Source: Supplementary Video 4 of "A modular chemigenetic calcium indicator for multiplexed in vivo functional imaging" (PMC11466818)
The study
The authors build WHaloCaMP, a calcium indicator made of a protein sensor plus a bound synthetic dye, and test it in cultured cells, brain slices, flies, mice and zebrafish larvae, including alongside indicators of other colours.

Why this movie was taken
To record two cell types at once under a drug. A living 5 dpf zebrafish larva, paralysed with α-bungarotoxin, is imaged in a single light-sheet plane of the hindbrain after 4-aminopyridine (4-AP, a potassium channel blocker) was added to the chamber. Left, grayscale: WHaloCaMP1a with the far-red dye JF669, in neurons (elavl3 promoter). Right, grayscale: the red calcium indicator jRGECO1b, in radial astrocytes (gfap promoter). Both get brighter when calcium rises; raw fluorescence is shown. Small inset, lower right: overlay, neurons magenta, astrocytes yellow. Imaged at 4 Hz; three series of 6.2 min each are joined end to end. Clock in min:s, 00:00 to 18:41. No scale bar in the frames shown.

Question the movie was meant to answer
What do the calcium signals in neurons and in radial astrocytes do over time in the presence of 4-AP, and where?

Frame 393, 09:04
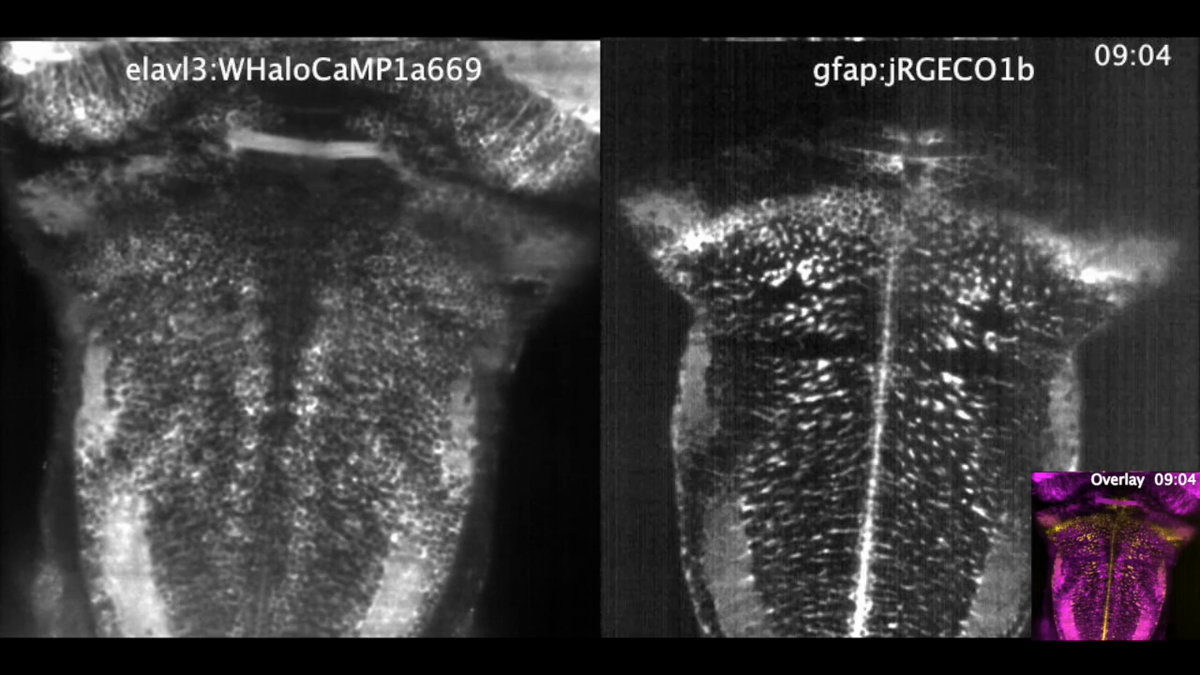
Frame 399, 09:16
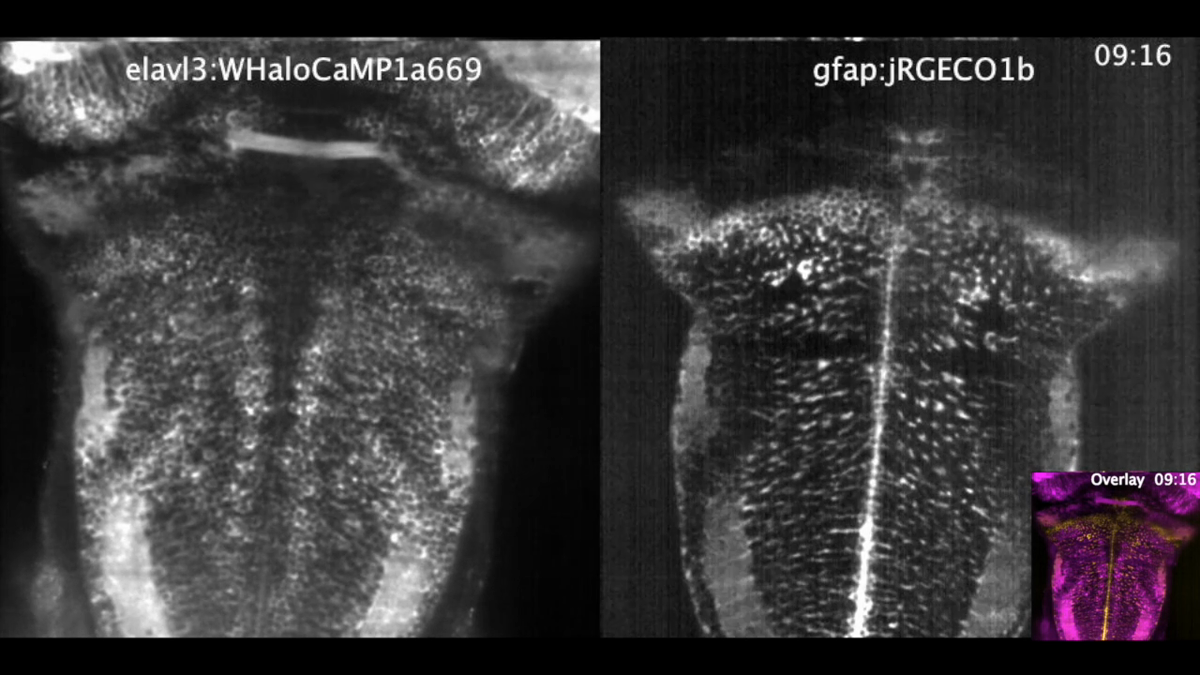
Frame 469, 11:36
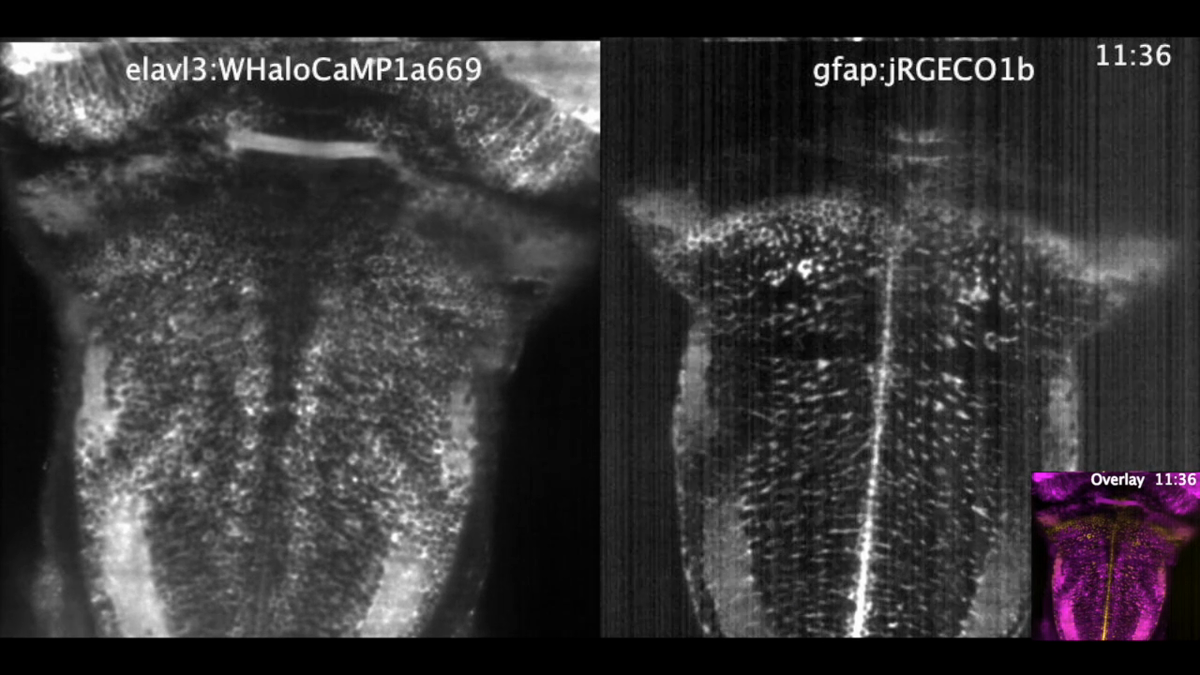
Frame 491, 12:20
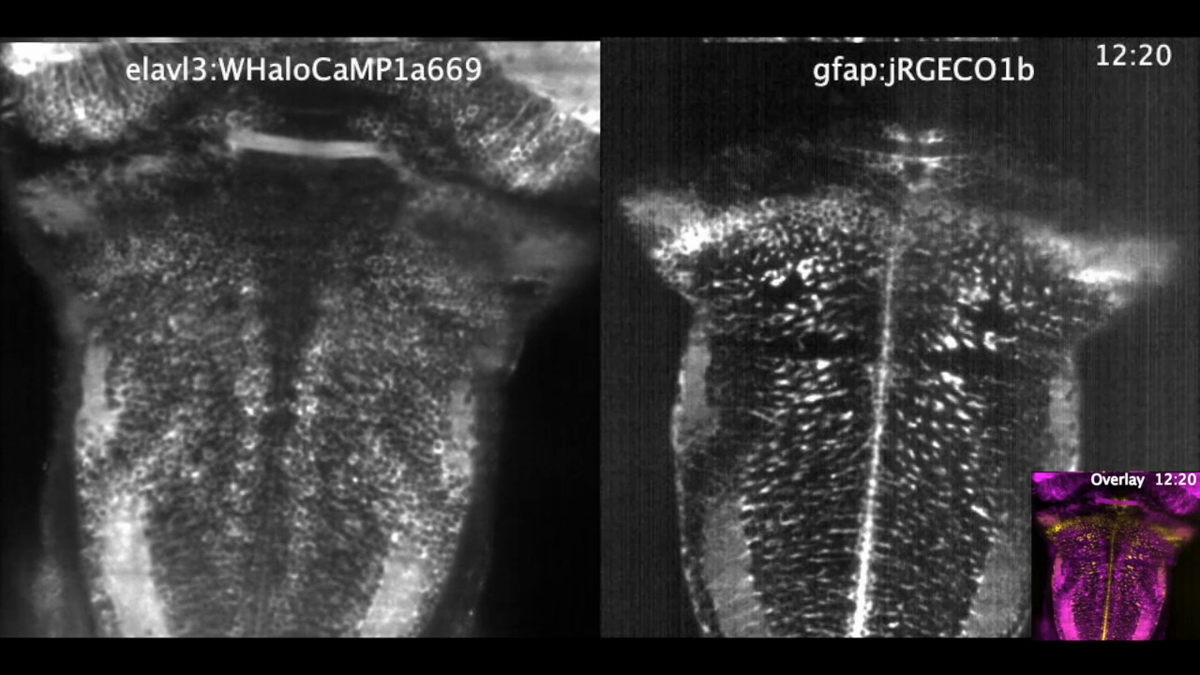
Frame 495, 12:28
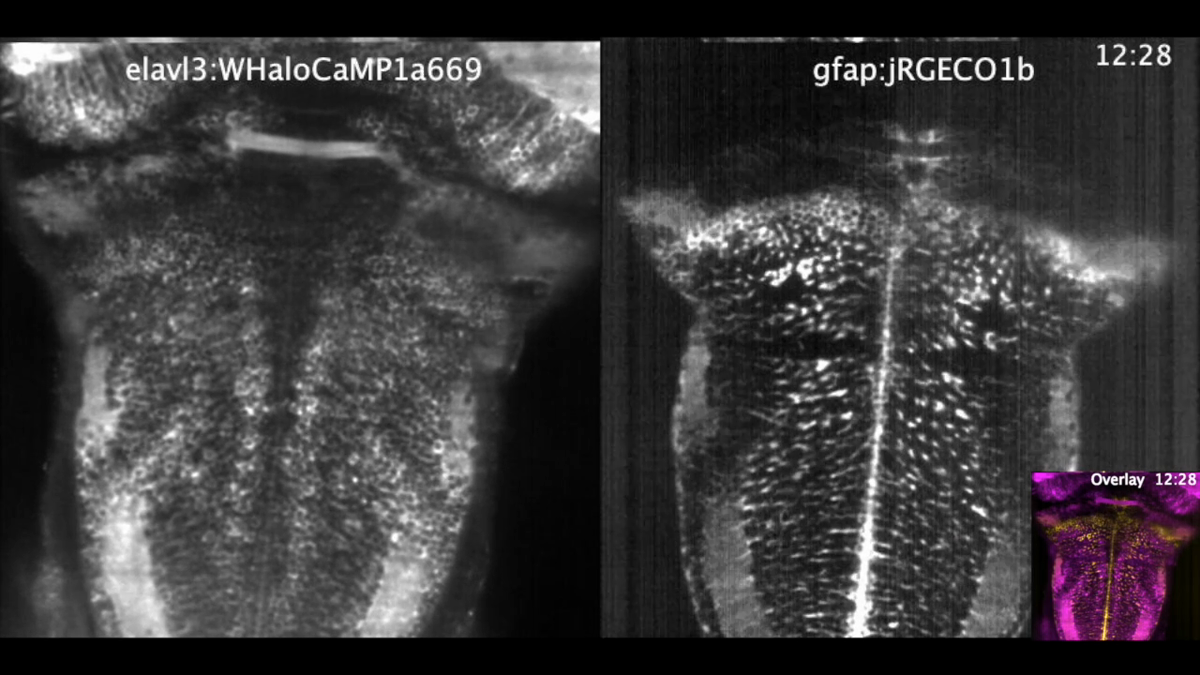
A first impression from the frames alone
Cell bodies are recruited progressively while process responses change much less. Seen in frames and earlier measurements: the front of the seam gains roughly 15-20% in the responses near 09:12, 12:28 and 13:16, then about 45% at 15:04, about 70% at 15:16, and about doubles at 16:28. The outgoing processes were already strongly recruited at 09:04 and 13:04. Inference: invasion of the cell body is gated separately from the process response and opens with repetition. Candidates are store loading, summation with residual calcium, or rising drive. In mouse astrocytes, spread from processes to the cell body is also conditional. The step from weak to strong between 13:16 and 15:04 looks more like crossing a threshold than a steady drift, though few events define it.

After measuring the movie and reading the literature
Glial calcium waves reach the midline only later
In one larval fish given a seizure drug, calcium waves in radial astrocytes reached the midline row of cell bodies last; early waves barely entered it and several late ones entered it strongly, while the outermost processes responded less.

Radial astrocytes of the larval hindbrain have cell bodies along the midline ventricle and processes running outward (established anatomy). Under 4-AP, the midline seam barely joins early calcium waves and joins several late ones strongly. This is real: 20 of 20 seam segments more than doubled their peak between early and late events, image shift was at most 0.35 px, the change survives subtraction of neighbouring light, and the drug-free movie lacks such waves. It is one fish, and no second 4-AP movie exists.

Two limits. The 12:28 wave is cut by a join between series. And recruitment is not monotonic: the front seam dropped back to 0.19 at 15:52, although the mid seam did not (0.40).

"Processes" are not one group. Near the seam most grow; far out most shrink. In the mid hindbrain 11 of 11 nearest objects rose and 0 of 10 farthest did; controlling for front-rear position, ratio and distance correlate at -0.70 (front) and -0.86 (mid). The seam half-rise came after the distal processes in 11 of 12 front and 8 of 8 mid events, though lags of 4-16 s are near the 4 s sampling.

The proposed separate gate for cell bodies is only partly supported. For it: mid seam response is unrelated to distal response (rho 0.07). Against it: seam response follows the neighbouring proximal response closely (0.96 front, 0.90 mid, n=13), and proximal responses near 0.4-0.46 gave the same front seam gain early and late. A steep but unchanging curve could do this. Fits favour a steep curve over a line, but fail to predict late events from early ones. Residual calcium is not required: the first strong front event began from baseline. Recent history and event order correlate at 0.92-0.93, so their effects cannot be separated.

I therefore favour inward spread that enters the midline only when proximal processes respond strongly (0.6). A medial shift of the drive is the main rival: the front rim is recruited with the seam, after an oscillator neuron falls quiet. Stores, single cells and mechanism are untested.

The paper's text mentions only large astrocytic waves, but Fig. 4j,k plots a late-recruited front cell and an early cell that fades. Conditional process-to-soma spread is known in mouse. What is left is a new case in a fish radial astrocyte. Sparse labelling at full frame rate would decide.

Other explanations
(1) Changed regional drive or network state: the front rim is recruited late too (ratio 2.90) and the front seam is nearly a linear copy of it (R2 0.96; early fit predicts late 0.79); the step follows loss of oscillator transients in n2 at about 13 min (Fig. 4k). Against: front-rear position does not explain the distance gradient (partial rho -0.70, -0.86). A medially shifting drive would fit everything seen, including the order. Rim identity (cell bodies or processes) is unresolved. 0.3; not exclusive of inward spread within cells.
(2) Glare: flanks rise by 33-49 grey levels when the seam rises by 85-120, and proximal ratios shrink from 1.9-1.4 to about 1.3 after local subtraction. Flank-subtracted seam still rises (front 0.22-0.25 to 0.76-1.04; mid 0.00-0.12 to 0.28-0.39). 0.04.
(3) Focus drift: small shift, seam back near baseline at 15:36. The drug-free seam did vary slowly (-0.075 to 0.136), far below the late peaks. 0.02.
(4) Saturated process signal hiding rising drive: up to 17% of front-left process pixels clip, but unclipped objects show the gradient. Indicator saturation is not excluded. 0.04.

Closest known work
Nearest: PMC11089000 (opened, passages), mouse hippocampal astrocytes: calcium starts in distal processes and reaches the soma conditionally; some events fade; depends on arousal and prior calcium. Same: distal-first order and fading events. Differs: mouse, no convulsant; at low arousal, prior activity there reduced propagation. Left as new here: the same kind of pattern in zebrafish radial astrocytes under 4-AP, with lateral decline and medial gain over minutes.
PMC11649242 (opened, passages): mouse cortex, soma recruited when over about 23% of the arbor is active, surge needs IP3R2. Same: soma follows extent of process activity. Differs: single cells traced there, not here.
PMC6707163 (opened, passages): zebrafish ventricular glia synchronise before PTZ seizures; analysis kept to the ventricular zone.
PMC8706707 (opened, passages): gap-junction-dependent waves in zebrafish cerebellar radial glia; no soma/process gating in the passages read.
PMC8806189 (opened, passages): mouse Müller glia, processes often active without the stalk, stalk delayed.
PMC12265949 and PMC8215280, opened, passages: noradrenaline and accumulating radial-astrocyte calcium; no compartment result found.

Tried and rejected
Permanent opening of a gate by repetition: front seam falls back at 15:48 (against this counter-example, mid seam does not). Linear filter of process signal: early fit fails on late events (R2 -0.10 front, -0.27 mid). Fixed threshold: early fit also fails. Residual calcium as a requirement: 14:52 started from baseline. History versus order: confounded. My earlier claim that the condition reverses within half a minute of rest is withdrawn: it rested on one event in one region. All-or-none cells: 47 front-rim spots shift gradually (median peak 0.35 to 0.90). Focus, glare and clipping as sole causes: rejected. Population neuronal fluctuation fell after 12.5 min, not rose; coarse, so rising drive is unsupported rather than excluded. Rear seam discarded, clipped.

